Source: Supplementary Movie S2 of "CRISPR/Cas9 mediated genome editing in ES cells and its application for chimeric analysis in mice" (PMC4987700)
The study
The authors edit genes in mouse embryonic stem cells with CRISPR/Cas9, inject clones mutated on both alleles into wild-type (ICR) 8-cell embryos, and study the mutant cells in the resulting chimeric mice. One gene tested is Dnajb13, which encodes a radial spoke protein of the 9 + 2 structure.

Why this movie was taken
To look at sperm made from Dnajb13 knockout (em2/em2) stem cells. Sperm were collected from the cauda epididymis of chimeric mice and observed after about 10 min in TYH medium. This is the GFP fluorescence view, shown in grey, single panel; a separate movie shows DIC. The stem cell line carries EGFP expressed ubiquitously and in the sperm acrosome, so the signal marks stem-cell-derived (mutant) cells; host-derived sperm are GFP-negative. Frame interval and scale are not given, and no clock or scale bar is visible in the first and last frames.

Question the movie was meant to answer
What is the motility of the GFP-labelled mutant sperm in medium?

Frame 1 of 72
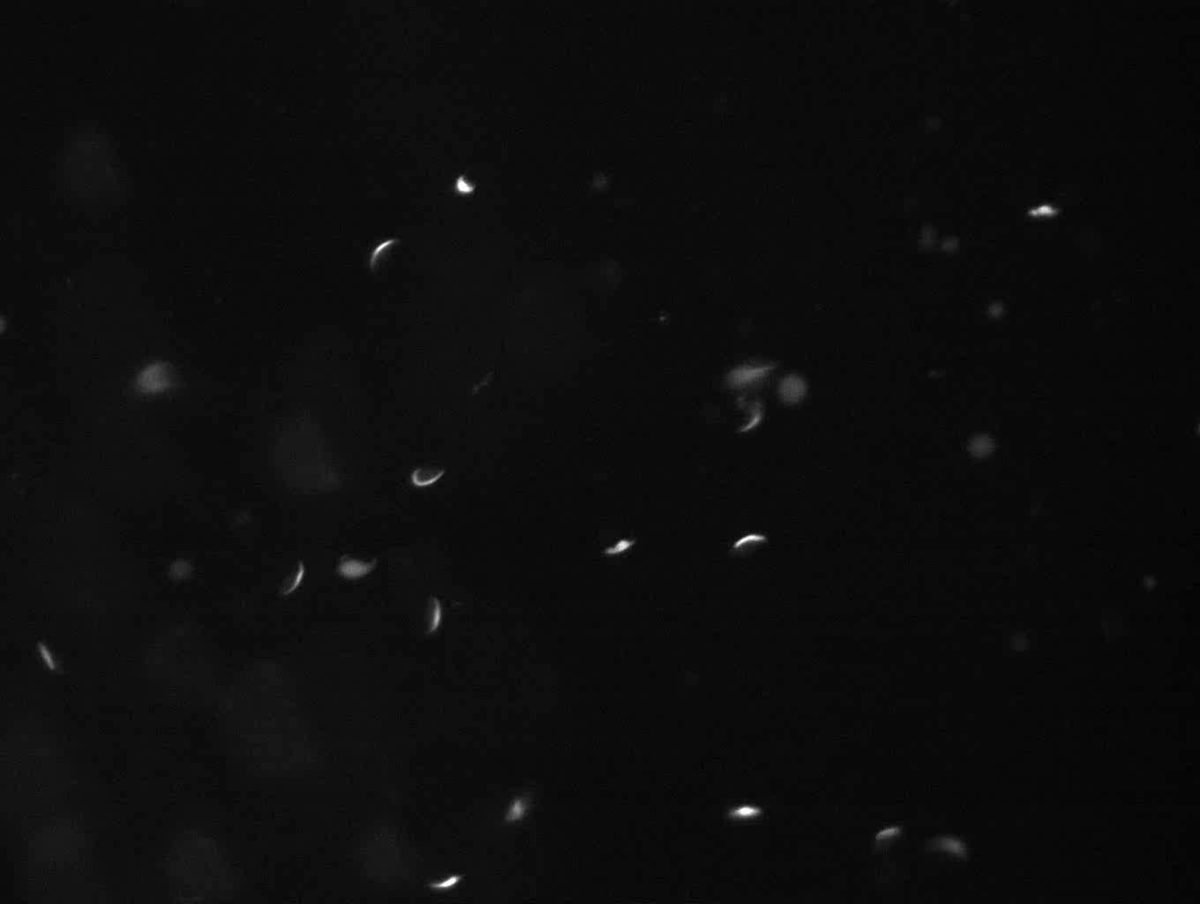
These are cauda epididymal mouse sperm whose acrosomes, the enzyme-filled caps over the front of the nucleus, carry EGFP inherited from Dnajb13-mutant stem cells. The caps show as bright crescents that follow the hooked head, or as shorter, compact shapes where a head is probably tilted or seen edge-on. Many caps look intact, so these sperm have probably not yet released their acrosomal contents. Flagella and host sperm do not show in this view, but the authors caption these sperm as tailless. Their DIC movie of the same field agrees: most labelled heads are bare, or carry only a stub, a thin filament or rounded cytoplasm, and at least one sits on a long, thin, irregular tail.

Normally, dynein motors slide the nine outer doublets of the axoneme, and radial spokes carry control signals from the central pair so that the tail bends rhythmically. DNAJB13 is a spoke protein that is also present in spermatid cytoplasm (PMC4236558), and it associates with the annulus while the mouse flagellum is being built (PMC2670831). Its loss could therefore disturb tail assembly as well as the beat. Reaching the cauda does not prove that sperm can swim, because fluid flow and duct contractions carry them there.

About eighteen labelled heads lie scattered, pointing in different directions; one frame cannot establish motility. Several faint round bodies match smooth, tailless spheres in DIC, probably cytoplasmic droplets or rounded germ cells, and the largest, dimmest patches lie far out of focus.

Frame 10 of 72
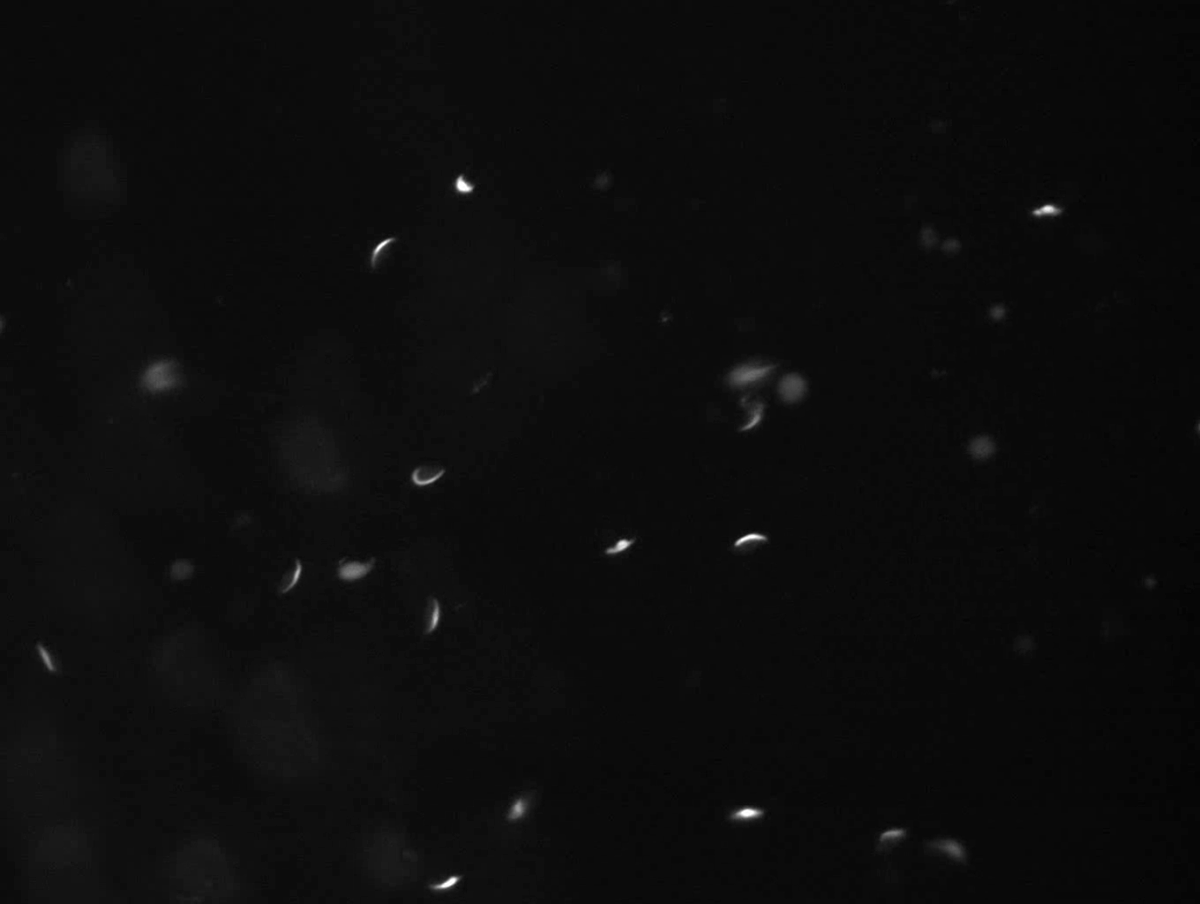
The mutant sperm are not swimming over this interval: every labelled head can be followed close to its starting place, most with orientation almost unchanged. A beating flagellum would normally push a free sperm forward and swing its head from side to side, yet these heads show neither progress nor rhythmic yaw.

A few heads, and some of the faint round bodies, creep by up to about a sixth of a head length, mostly in the same direction, while others stay put. Slow fluid drift past sperm that are partly stuck to the glass probably explains this better than propulsion, because tailless round bodies move too. The crescent just below the middle group flattens by about five degrees and begins to return. That is small enough for thermal jostling or a slight eddy to cause.

The simplest reason for the lack of thrust is that most of these cells have no full-length flagellum, as the DIC view of this field shows. The fault therefore probably lies in building or keeping the tail, before control of the beat can matter. Cell death is not excluded, and the frame interval is unknown, so no speed can be given. The caps keep their shape and brightness, with no sign of acrosomal release.

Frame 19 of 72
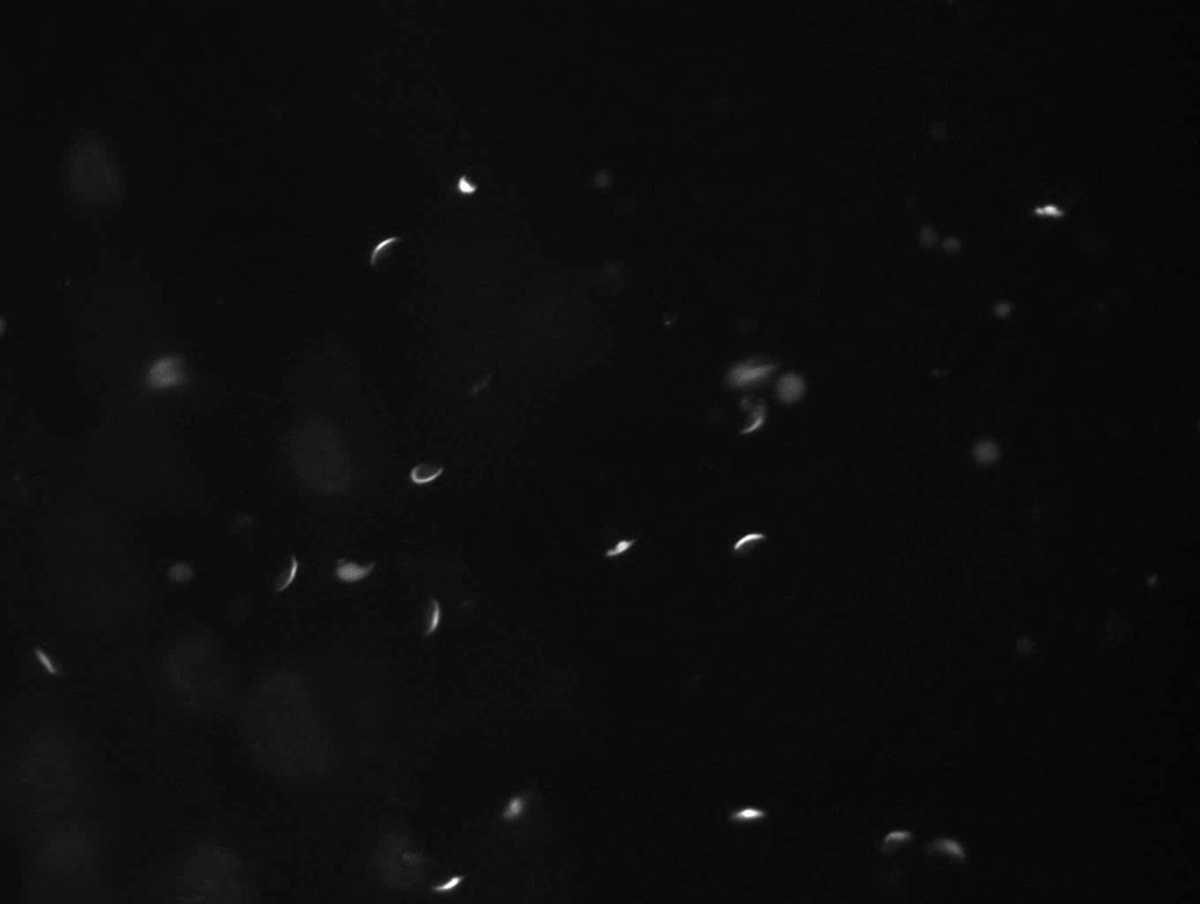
The mutant sperm still make no headway: each labelled head stays within a fraction of its own length of where it was, but a few now turn. The crescent just below the middle group tilts by about ten degrees while its centre hardly moves. The compact head near the upper edge, away from the main group, also turns by about ten degrees, and a rod-like head at the margin turns by slightly less.

A beating tail is an unlikely cause. In the DIC view, that crescent is a bare head with no tail to bend, and the compact head carries only a stub. Head-sized cells in water are small enough for thermal motion to turn them, and slow shear could do the same. The turns are gradual, and none repeats from side to side.

The drift explanation gains some support. The most blurred bodies, which lie well out of the focal plane, mostly shift together and farther than most sharp heads. Fluid usually moves more slowly beside glass, so sperm settled on or stuck to the surface would be carried less than material suspended above it. A couple of heads creep slightly the opposite way, so drift in one direction is not the whole account. The acrosomal caps remain in place, with no visible loss of EGFP.

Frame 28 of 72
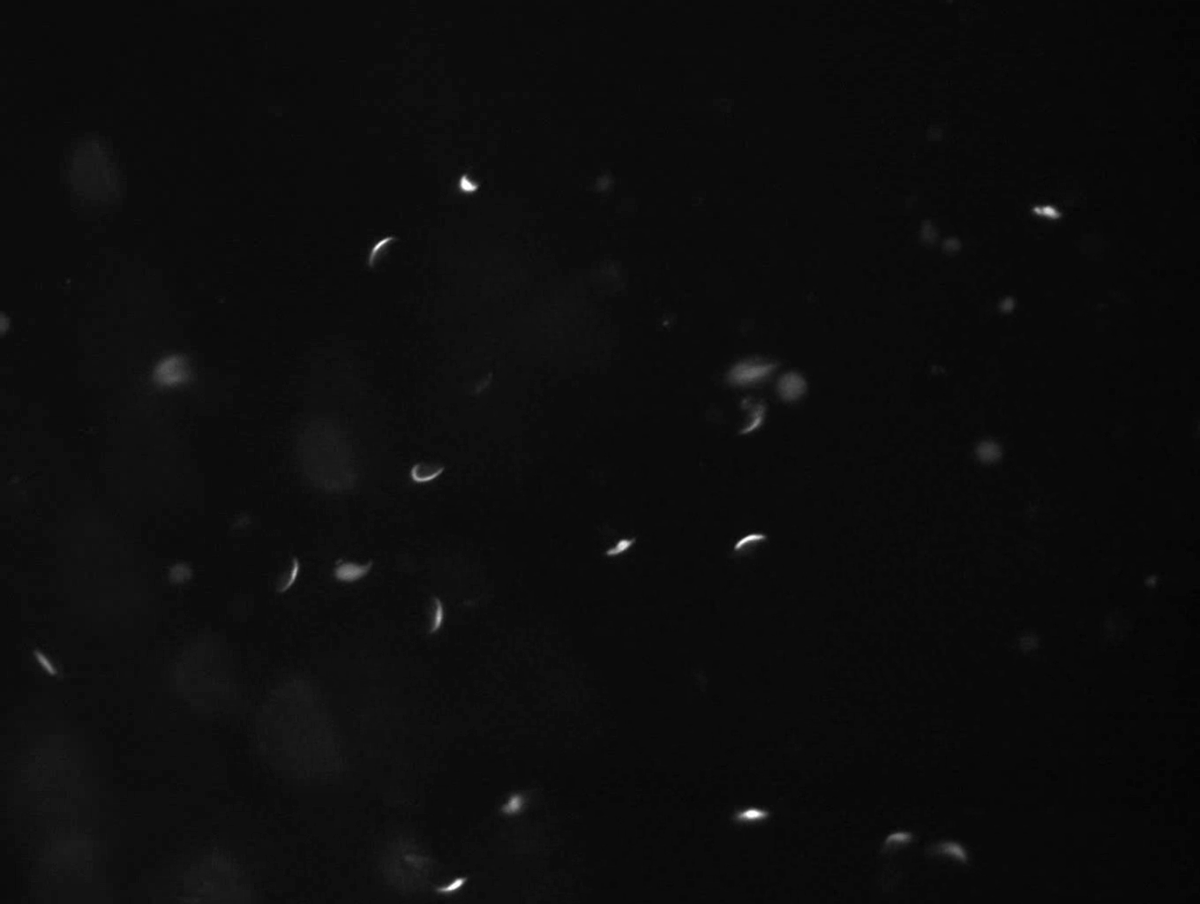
The mutant sperm remain stalled. Their small movements are slow, and none has the rhythm a beating flagellum would give the head. The crescent below the middle group now swings a few degrees back from its earlier tilt, so its motion is not a one-way turn. The compact head near the upper edge keeps turning the same way, by almost ten degrees more.

Sperm are small enough that viscosity stops them almost at once when propulsion ends, so they cannot coast. Continuing creep needs flow, thermal motion or a working tail. Flow fits the deeply blurred bodies, which keep gliding together while most sharp heads shift only slightly. Thermal motion and slow shear probably account for the turning heads: each turns independently of its neighbours, and the crescent is bare in DIC.

Two heads in the upper part of the field creep slightly against the drift, which local attachment or eddies could explain. Fast beating could in principle fall between frames, but it would probably smear some heads, and their edges stay crisp. The few long tails seen in the DIC view of this field drift slowly without beating. The EGFP-marked caps are unchanged.

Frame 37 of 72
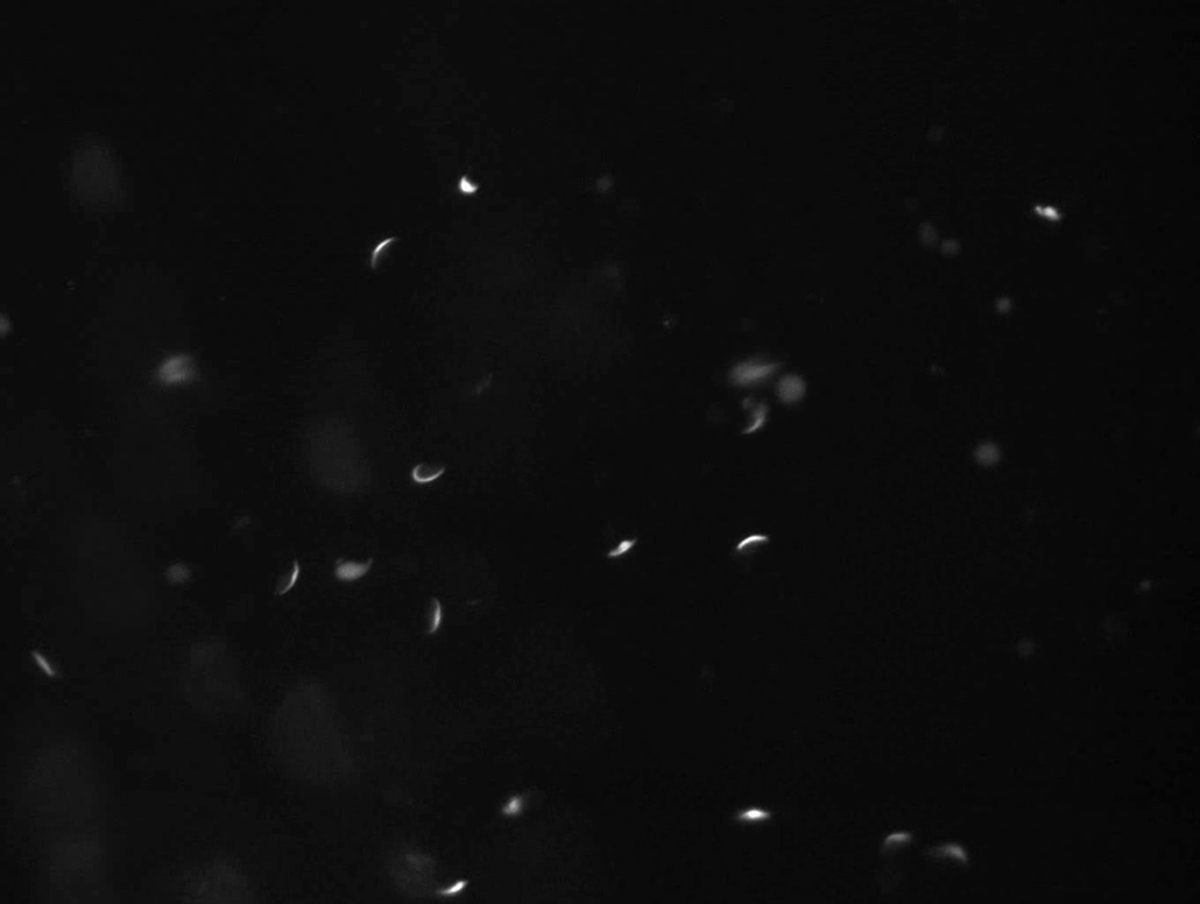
The mutant sperm still do not swim. Most sharply focused heads shift by less than about a tenth of their length, and most, including the crescent below the middle group, end within a few degrees of where they started. The compact head near the upper edge is the exception: it turns by another seven degrees or so, continuing one slow rotation while its centre hardly moves. A sperm rolling or pivoting on its attachment would do this. A beat would reverse the turn repeatedly.

The surrounding flow looks less uniform than I described. The most blurred bodies below the blurred head glide one way by roughly a quarter of a head length, but a few smaller, mildly blurred round bodies wander slightly the opposite way. Because these have no tails, fluid layers probably move in different directions at different depths, as in a shallow recirculating drop. The smallest bodies also jitter more than the heads, as thermal motion predicts. Heads that earlier crept against the main drift therefore need not have been driven by tails.

This persistent lack of headway fits cells that mostly lack a flagellum to beat. It does not show whether the tail failed to assemble or was lost later. The acrosomal EGFP stays in place.

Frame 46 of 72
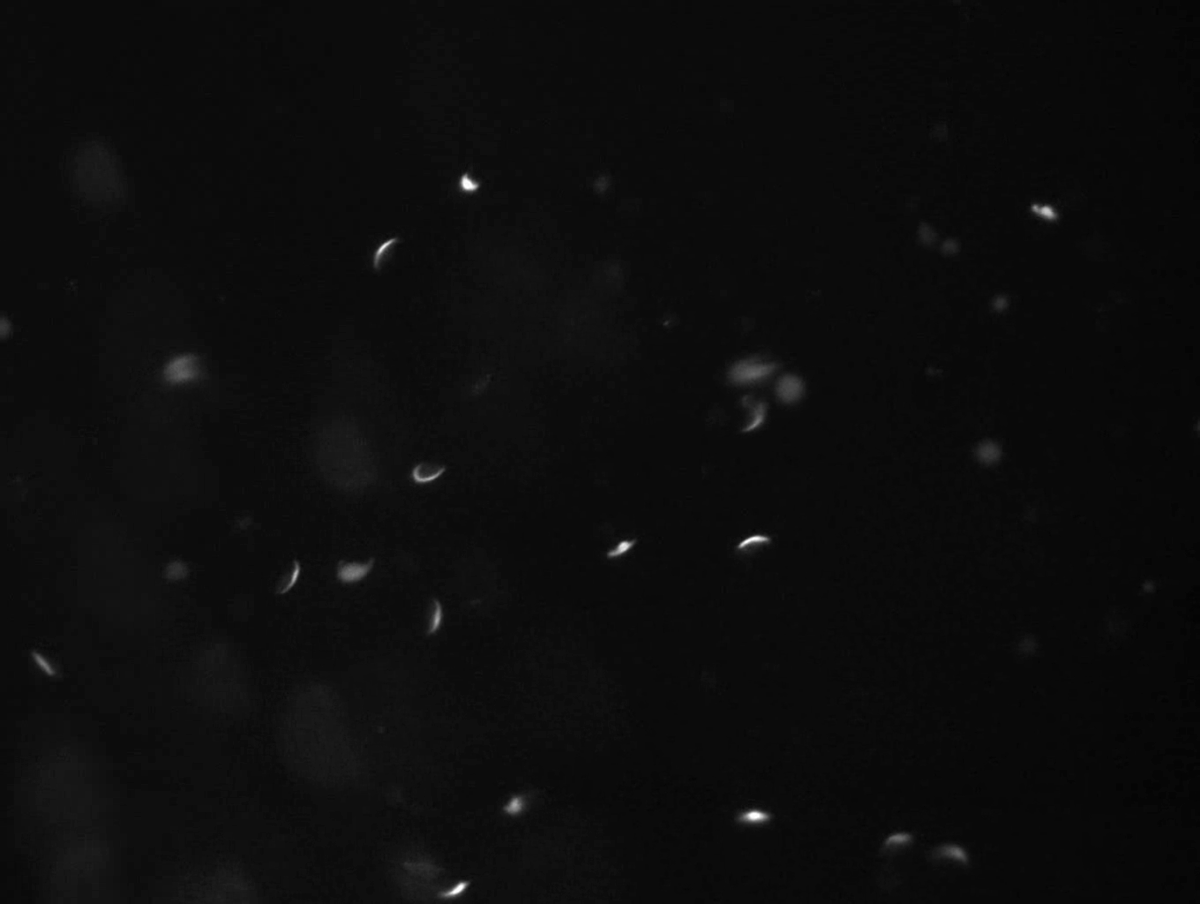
The mutant sperm still generate no visible thrust. Most sharply focused heads nearly hold position and orientation, while deeply blurred bodies glide by up to about a quarter of a head length in their usual direction. The crescent below the middle group is an exception: it flattens by almost ten degrees, then starts to tilt again just before the end of the interval. With its earlier tilt and partial return, this is slow, irregular rocking about nearly the same place. Because DIC shows that head without a tail, the rocking probably comes from thermal motion or eddies.

The compact, bright head near the upper edge slows its turning. It creeps by roughly a tenth of a head length, and a nearby round body without a tail moves about the same distance the same way, so the fluid may carry both. Small bodies lower on that side creep the opposite way, so depth alone may not explain the pattern: the flow probably also varies across the field.

Heads that stay still nearby are probably held to the glass. A stuck head could still rock if it had a strongly beating tail, yet none shows a regular swing. That fits the loss of functional flagella; cell death remains possible. The acrosomal caps keep their EGFP.

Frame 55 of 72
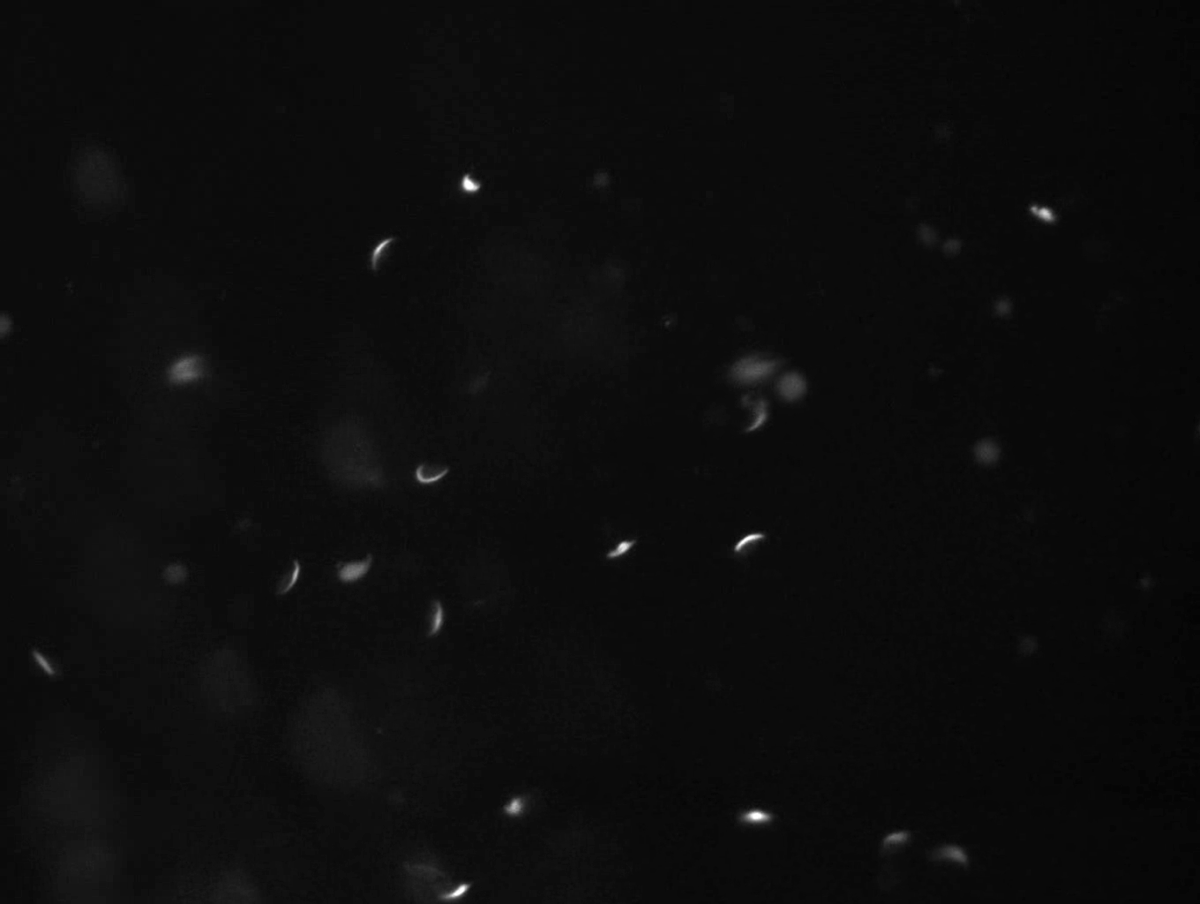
The mutant sperm still do not swim, but one of them changes posture again: the crescent below the middle group tilts by roughly thirteen degrees while its centre shifts only about a tenth of a head length. This undoes the flattening of the previous interval and carries the head past its earlier tilt, so the sperm rocks both ways, slowly and without a fixed period. DIC shows this head bare, so it is probably pivoting or rolling under thermal motion or small eddies. Neighbouring heads do not rock in step with it, so a shared shake of the whole preparation is unlikely.

Most sharp heads nearly hold their places, while the deeply blurred bodies keep gliding by up to a quarter of a head length. The members of the middle group shift slightly together, as if loosely stuck together or carried by the same fluid, and its elongated member blurs and dims as it probably rolls or moves in depth. The compact head near the upper edge and a nearby round body now diverge sideways, so their earlier shared motion was weaker evidence for drift than I suggested. Overall, these sperm show no propulsion, and their acrosomal EGFP persists.

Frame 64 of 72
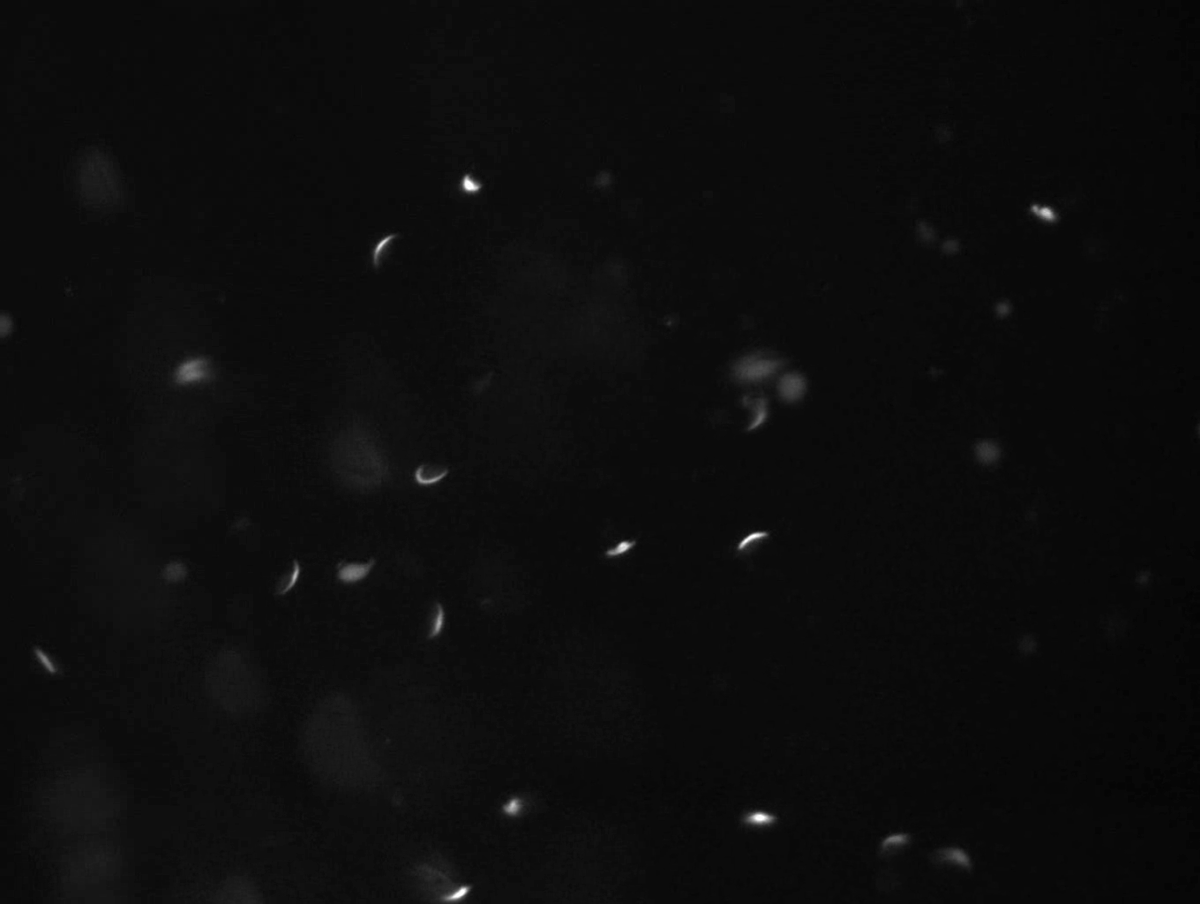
The mutant sperm still do not propel themselves, and the crescent below the middle group pauses near its steepest tilt. It shifts about a tenth of a head length and ends at nearly the same angle. A pause like this is expected of a head that wanders in angle at random, and does not fit a flagellum bending at a steady rhythm.

A moderately blurred head on the side with most of the deep, blurred bodies gives better evidence of drift. It slides about a fifth of its length with its orientation nearly fixed, and the blurred bodies below it move a similar distance the same way. It also brightens and sharpens slightly, as if carried toward the focal plane. Sharply focused heads close by stay put, probably because they are held at the glass. Shared transport fits flow better than several sperm swimming in step.

In the middle group, the elongated head has become dimmer and more blurred, so it has probably moved in depth; its EGFP need not have been lost. This persistence strengthens the case that these mutant cells lack a working flagellum, but cannot say how the tails were lost. The other EGFP caps remain in place.

